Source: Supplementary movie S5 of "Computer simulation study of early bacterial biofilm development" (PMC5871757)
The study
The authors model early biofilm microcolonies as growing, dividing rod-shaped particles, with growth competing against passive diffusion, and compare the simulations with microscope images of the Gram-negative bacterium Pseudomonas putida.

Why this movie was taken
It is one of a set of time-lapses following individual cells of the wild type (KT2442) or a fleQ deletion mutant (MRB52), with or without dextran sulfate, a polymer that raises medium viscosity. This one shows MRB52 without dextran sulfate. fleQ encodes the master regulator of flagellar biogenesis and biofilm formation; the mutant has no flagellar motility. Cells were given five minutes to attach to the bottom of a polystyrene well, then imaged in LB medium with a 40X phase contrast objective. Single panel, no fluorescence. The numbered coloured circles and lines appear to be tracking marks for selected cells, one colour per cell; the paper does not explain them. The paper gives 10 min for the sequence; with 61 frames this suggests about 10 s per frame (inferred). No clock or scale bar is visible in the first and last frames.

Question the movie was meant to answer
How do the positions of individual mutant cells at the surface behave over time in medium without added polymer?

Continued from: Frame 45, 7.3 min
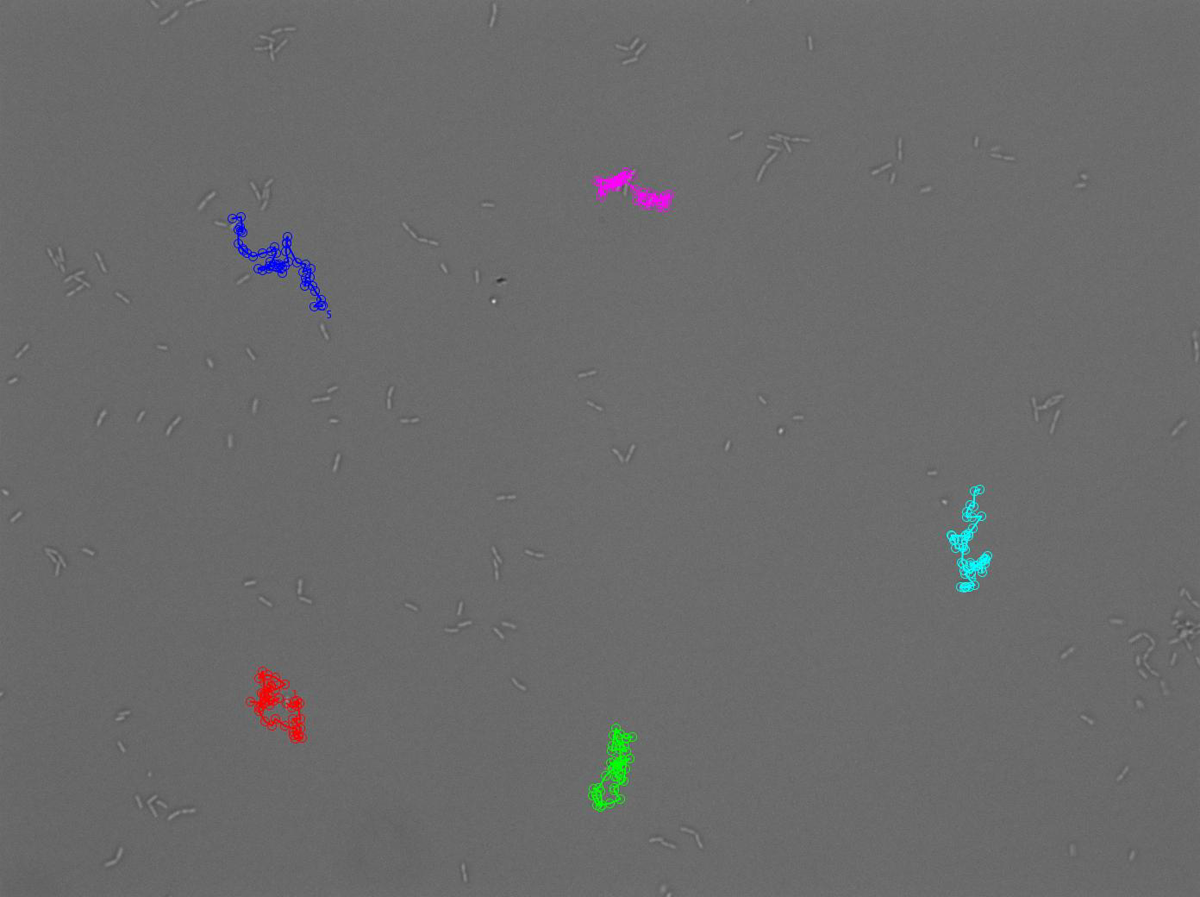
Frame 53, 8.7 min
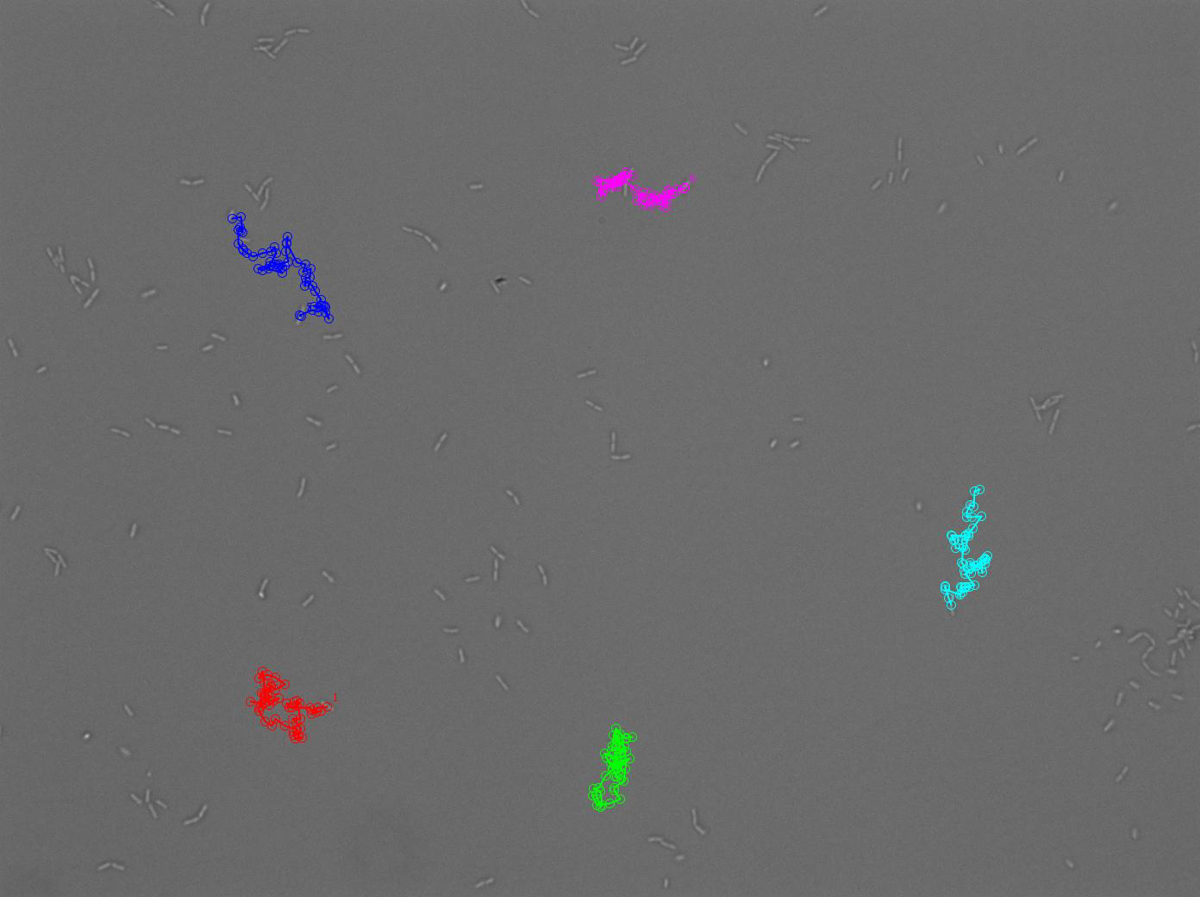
Chance thermal steps still set each cell's course, and cell 5 now shows this best: it reaches the end of its long run by about 8.0 min, then turns back sideways by 8.5 min, so the run needs no current to explain it. Cell 1 leaves its old ground again in a new direction, and the tracked cell at upper middle lingers until about 8.2 min before moving on. Cell 4 adds a little range, while cell 3 stays on ground already covered.

Cell contacts differ in strength. In the close-up, the V-shaped pair closes, opens the other way, straightens and folds into an L without separating, so it is probably hinged at a pole, perhaps by an unfinished division. A looser group breaks up: its last two rods line up end to end at 8.2 min and lie apart by 8.7 min. The forked pair nearby and the two rods near the field's centre keep place and angle, so firm adhesion persists without working flagella.

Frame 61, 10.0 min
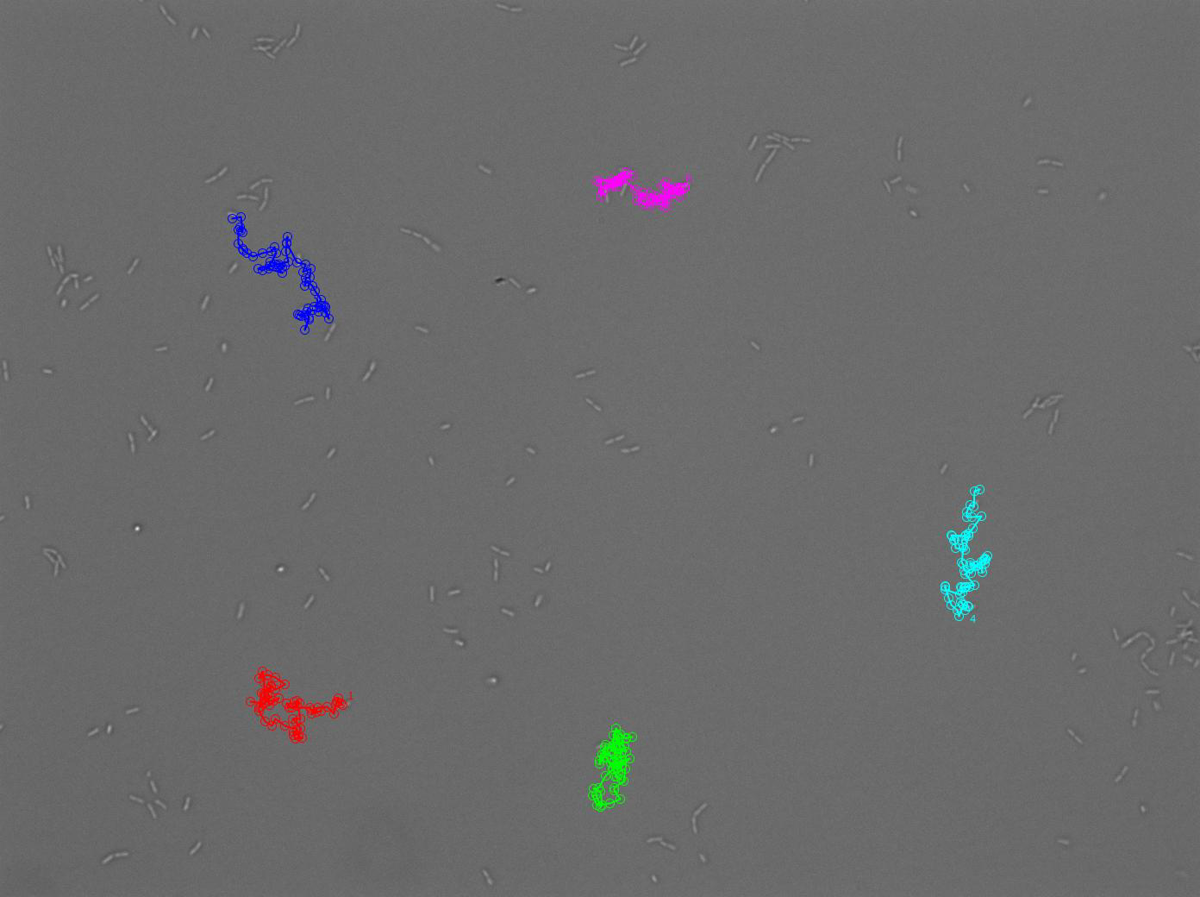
Brownian motion keeps every tracked cell moving in short, reversing steps to the end, and none shows the straight run of a swimmer. Cell 1 pushes slightly farther out, then lingers from about 9.2 min. Cell 4 advances a little and doubles back, while cells 3 and 5 and the tracked cell at upper middle gain little ground. Such wandering fits diffusion hindered near the plastic; attachment itself is not visible.

Probable daughters are still separating. In the close-up, a waisted rod seen at 8.8 min is two short cells at 9.0 min, clearly apart by 9.3 min and more than two rod lengths apart by 10.0 min. They alternately tip into bright dots and lie flat, so they are probably loosely held or free. Another waisted pair nearby comes apart from about 9.5 min. The V-shaped pair ends as nearly parallel, offset rods, so its contact was not a lasting polar hinge.

The forked pair, the two rods near the field's centre and a long curved chain beside the dense edge group largely keep their places, while looser cells around that group rearrange. Loose and firmly held cells therefore coexist to the end. Growth is visible where cells are held: the four rods of a group near the top edge are about a third longer than at the start and have splayed apart.

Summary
Without FleQ, these P. putida cells build no working flagella, so Brownian motion, opposed by whatever adhesion each cell makes, sets their positions on the plastic. By 0.5 min solitary rods were turning and stepping aside while most groups barely moved. All five tracked cells made random walks with similar steps, about three quarters of a rod length per ten seconds; the one at upper middle, at first beside a companion, came loose after about 2.5 min and had left by 6.0 min. Cells 1 and 3 lingered in patches until about 4.0 min, left, and partly retraced their ground by 7.3 min. Contacts proved flexible and often brief: waisted pairs came apart at about 1.7, 3.6, 6.8 and 9.0 min, small clusters bent and lost cells, and chance encounters ended within minutes. About half of the separate rods and groups kept place and angle over the first minute, about a third over the last, and about a fifth over the whole ten minutes. Growth was too slow to explain the movements but was visible: rods in a held group lengthened by about a third.

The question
The tracked mutant cells made winding, reversing walks with no sustained swimming run. By 10.0 min, cells 4 and 5 lay about nine rod lengths from their starts, cell 1 six or seven, the upper-middle cell five and cell 3 two or three. The frames at 0.7, 4.7, 7.3 and 10.0 min show this. Mean squared displacement rose roughly in proportion to time, as diffusion predicts. The movie answers the question clearly for these cells but only partly for the population, because the tracks omit the firmly held cells. Net shifts share no one direction, but five tracks cannot exclude weak drift. In the companion movies nearly all cells kept place and angle over the first minute, both in the wild type without dextran and in this mutant with it. Losing FleQ therefore loosens many cells, and dextran holds them in place; how much of that is viscosity and how much stronger contact is not shown.

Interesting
1. Some cells keep place and angle while neighbours wander. In earlier work FleQ activated the promoter of the adhesin gene lapA, and a fleQ mutant failed to stick to polystyrene although a fliG mutant, non-motile with FleQ intact, did stick (PMC5026340). Lost adhesion, more than lost swimming, probably explains the loose cells; why some still hold is unknown. Labelling LapA, restoring lapA alone and applying gentle flow would test it.

2. Lingering and excursions can come from one plain random walk. Cells 1 and 3 stepped as far as the others while they stayed in their patches, so the patches need no tether or sticking. If rods are about 2 µm long, the tracks give roughly 0.05 µm² per second, several times slower than expected in open liquid, as drag near a wall would cause. My confidence in the random walk is fair, in the number low. Faster imaging, measured cell height and a non-stick coating would test it.

3. Probable sisters separate, and one can stay held while the other leaves, as in two pairs between 3.5 and 3.8 min. Unfinished division could form a hinge that thermal jostling breaks, so a weakly adhering microcolony would lose cells as it grows. Bending and parting are clear; the division origin is likely for waisted pairs. Envelope staining, lineage imaging from before settling and mixed cells carrying two different fluorescent proteins would distinguish sisters from chance contacts.

